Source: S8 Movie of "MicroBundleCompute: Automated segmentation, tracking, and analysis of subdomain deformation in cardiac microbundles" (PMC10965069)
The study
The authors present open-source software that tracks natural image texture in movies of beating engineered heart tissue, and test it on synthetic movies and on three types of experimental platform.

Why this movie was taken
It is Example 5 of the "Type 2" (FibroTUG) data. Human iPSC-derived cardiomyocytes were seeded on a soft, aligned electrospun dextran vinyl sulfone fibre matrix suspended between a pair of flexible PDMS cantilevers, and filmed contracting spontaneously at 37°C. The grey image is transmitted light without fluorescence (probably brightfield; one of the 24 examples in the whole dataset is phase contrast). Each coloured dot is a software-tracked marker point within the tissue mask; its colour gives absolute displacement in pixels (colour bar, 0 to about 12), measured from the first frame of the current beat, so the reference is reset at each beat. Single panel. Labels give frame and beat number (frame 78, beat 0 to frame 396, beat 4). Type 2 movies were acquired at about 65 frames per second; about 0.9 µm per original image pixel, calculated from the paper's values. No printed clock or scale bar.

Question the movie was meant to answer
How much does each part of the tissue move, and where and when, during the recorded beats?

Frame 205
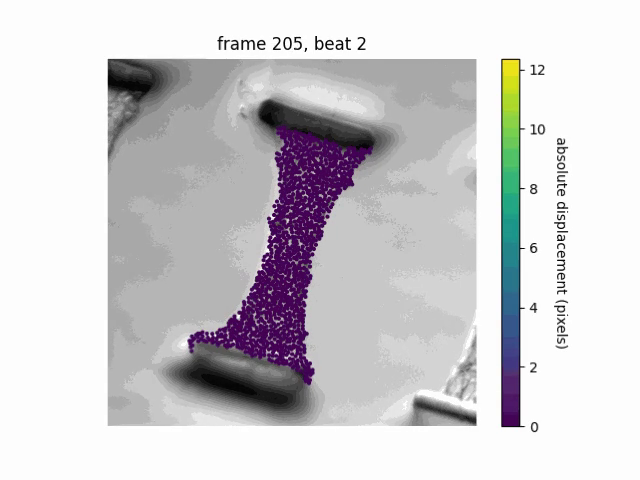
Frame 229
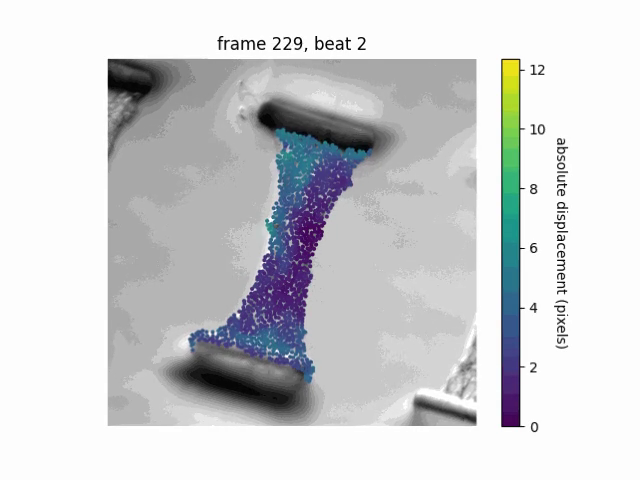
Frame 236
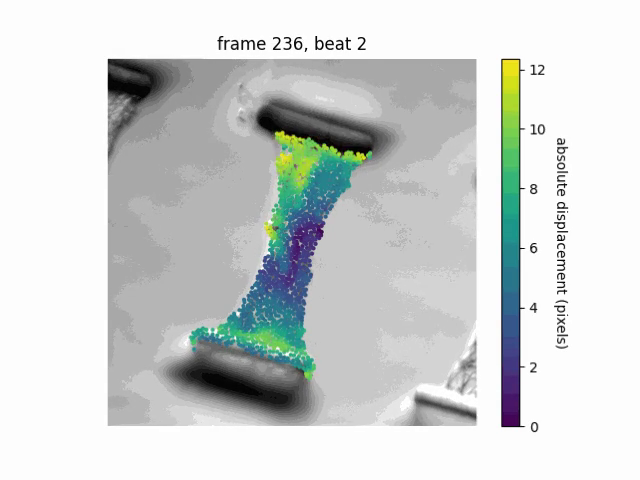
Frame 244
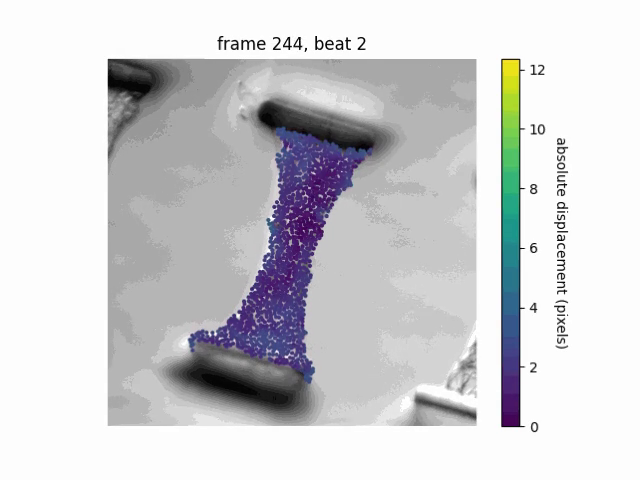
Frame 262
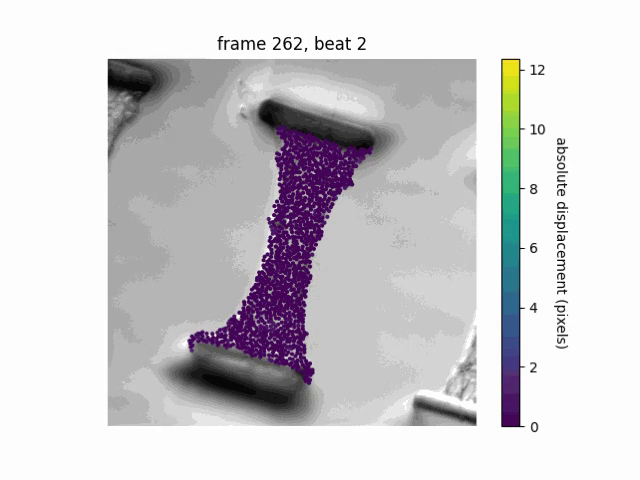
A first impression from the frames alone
The lower half follows a different path out and back, and the still zone moves along the bundle within each beat. Seen: when the upper post-side tissue is at about the same displacement (7-8 pixels), the interior of the lower half is at only about 2-3 pixels on the rise (clock frame 232) but about 4-5 on the fall (clock frame 241). The still zone covers the waist and part of the lower half at onset (101, 229). It becomes a slanting waist strip at peak, and late in the fall it reaches up the less mobile flank toward the upper post (244, 308, 372). It therefore migrates toward the upper post in every beat, which the background does not describe. Inference: internal shortening passes from the upper to the lower part of the bundle, so late in the twitch the lower half is still shortened while the upper half has begun to re-lengthen. Established: conduction over about 0.4 mm should take only milliseconds, so slower local force kinetics or viscoelastic tissue fit better than excitation delay. A free suspended bundle carries nearly equal tension at both ends, so unequal local twitches should mainly change interior motion. Any lag of the lower post itself would need drag, a viscoelastic attachment or a side contact.

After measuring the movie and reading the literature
Segments of a beating heart bundle take turns
In one lab-grown heart-muscle bundle, in all five beats filmed, a band in the lower middle shortened and lengthened a few hundredths of a second later than the tissue nearest the lower post, so the lower half returned by a different path although the two halves as wholes kept time.

No test of cause was possible: these files hold no calcium, voltage or passive-stretch data. What follows is motion.

The loop is real in this one tissue. At equal upper-end displacement, the mid-lower tissue had moved 1.9 pixels on the way out and 3.3 on the way back, with the same sign in five of five beats. Tracking the dots gives direction as well as size: the axial loop is present in the mid-lower zone and absent beside the lower post.

The travelling still zone is mostly an impression. The line of zero axial displacement stays at mid-bundle until three frames after the peak, and drifts toward the upper post only when the zone itself moves less than about a pixel.

The first reader inferred that shortening passes from the upper half to the lower. It does not. Averaged over beats the halves agree within 0.1 frame; single beats differ by up to 0.75 frame with no consistent leader. The asynchrony lies within the lower half. Its waist-side piece is later than its post-side piece in five of five beats, by 16-59 ms rising and 13-38 ms falling, depending on where the borders are drawn. The authors' sector strains agree in both rows and all five beats, and one late sector is first stretched by about one per cent, then shortens by five.

Some measurements go against a simple picture. In the raw image only the upper edge lags; the other edge shows little lag where it could be tracked, and one sixth-column marker is not late. The two posts move in step, but their plotted forces differ twofold, which leaves room for out-of-plane motion.

I favour, as an inference, segments in series with different local twitch timing or strength. Uniform viscoelasticity does not predict the early stretch; projection error remains the main rival.

Timing spread also exceeds beat scatter in the one other Type 2 tissue, so two of two. One Type 1 tissue has a uniform rise but an uneven fall, at a lower frame rate. The late-band pattern was tested in this tissue alone.

The source paper already says that subdomain peaks do not coincide and plots this tissue's fourteen strain curves, including the one that rises before it falls. A successor builds synchrony metrics over 670 bundles. What remains new is small: the order of the segments and the rise-fall loop.

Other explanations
1. Upper-to-lower passage of shortening (first reader), about 5%. Against: halves synchronous on average, no consistent leader per beat; bottom-row sectors run early-late-early along the bundle. The top row is less tidy: fifth column intermediate.
2. Out-of-plane bending, rotation or sector-tracking error, about 13%. For: authors note out-of-plane motion in thin Type 2 tissues; unequal post forces in this example; one raw edge does not show the lag. Against: repeats in 5 of 5 beats, in two sector rows, and on the other raw edge. Beat repeatability alone cannot exclude a repeatable projection error.
3. Viscoelastic loop in uniformly activated tissue, about 10%. For: slow tail each beat. Against: early stretch then late shortening of one sector, which needs spatial differences. No passive test available.
4. Conduction delay alone, about 7%. Against: 13-59 ms over roughly 100 um, not ordered along the axis, needs very slow coupling (established knowledge plus inference). No voltage or calcium data.
Late still-zone drift: the dots end 0.1-0.6 px toward the upper post, while the raw posts have nearly symmetric small tails; a residual offset of that size can move the zero line. Its origin is untested.

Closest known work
Nearest: PMC10965069 (source; opened): same tissue, reports subdomain peak-time heterogeneity and plots the curves. Left as new: only the segment order and the rise-fall loop.
PMC13492994 (opened, passages): successor; strain peak asynchrony, global synchrony index and time-warping distance over 670 microbundles. Same effect at scale; passages read give no loop for this tissue.
PMC11653763 (opened, passages): FibroTUG platform, contraction and calcium, 16-region calcium correlation; no local strain timing in passages read.
PMC13574337 (opened, passages): tug-of-war between serial sarcomeres in iPSC cardiomyocytes; same principle, but sarcomere scale and largely stochastic between beats, whereas here the pattern repeats.
PMC9662801 (opened, passages): regional strain and occasional asynchronous beating in injured microtissues.
PMC8393947, PMC10716988 (abstracts only): early lengthening or rebound stretch in whole hearts.

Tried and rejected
Image corners as fixed references: noisy, neighbouring structures or palette banding; so no stage-motion correction. Full-height raw patches under the S9 overlay: correlation failed. Bins near the zero line: timing SD 1.8-2.6 frames, not used. Single-value lag of 46/25 ms: replaced by a range because it depends on zone borders. Marker centroids as independent timing: inconsistent (sixth column late in the top row, not in the bottom row), SD up to 0.9 frame, a check. Dot-track scaling to decoded colours: slope about 1.95, correlation 0.78-0.94 from early rise to late fall (0.20 once displacement is near zero), a check.

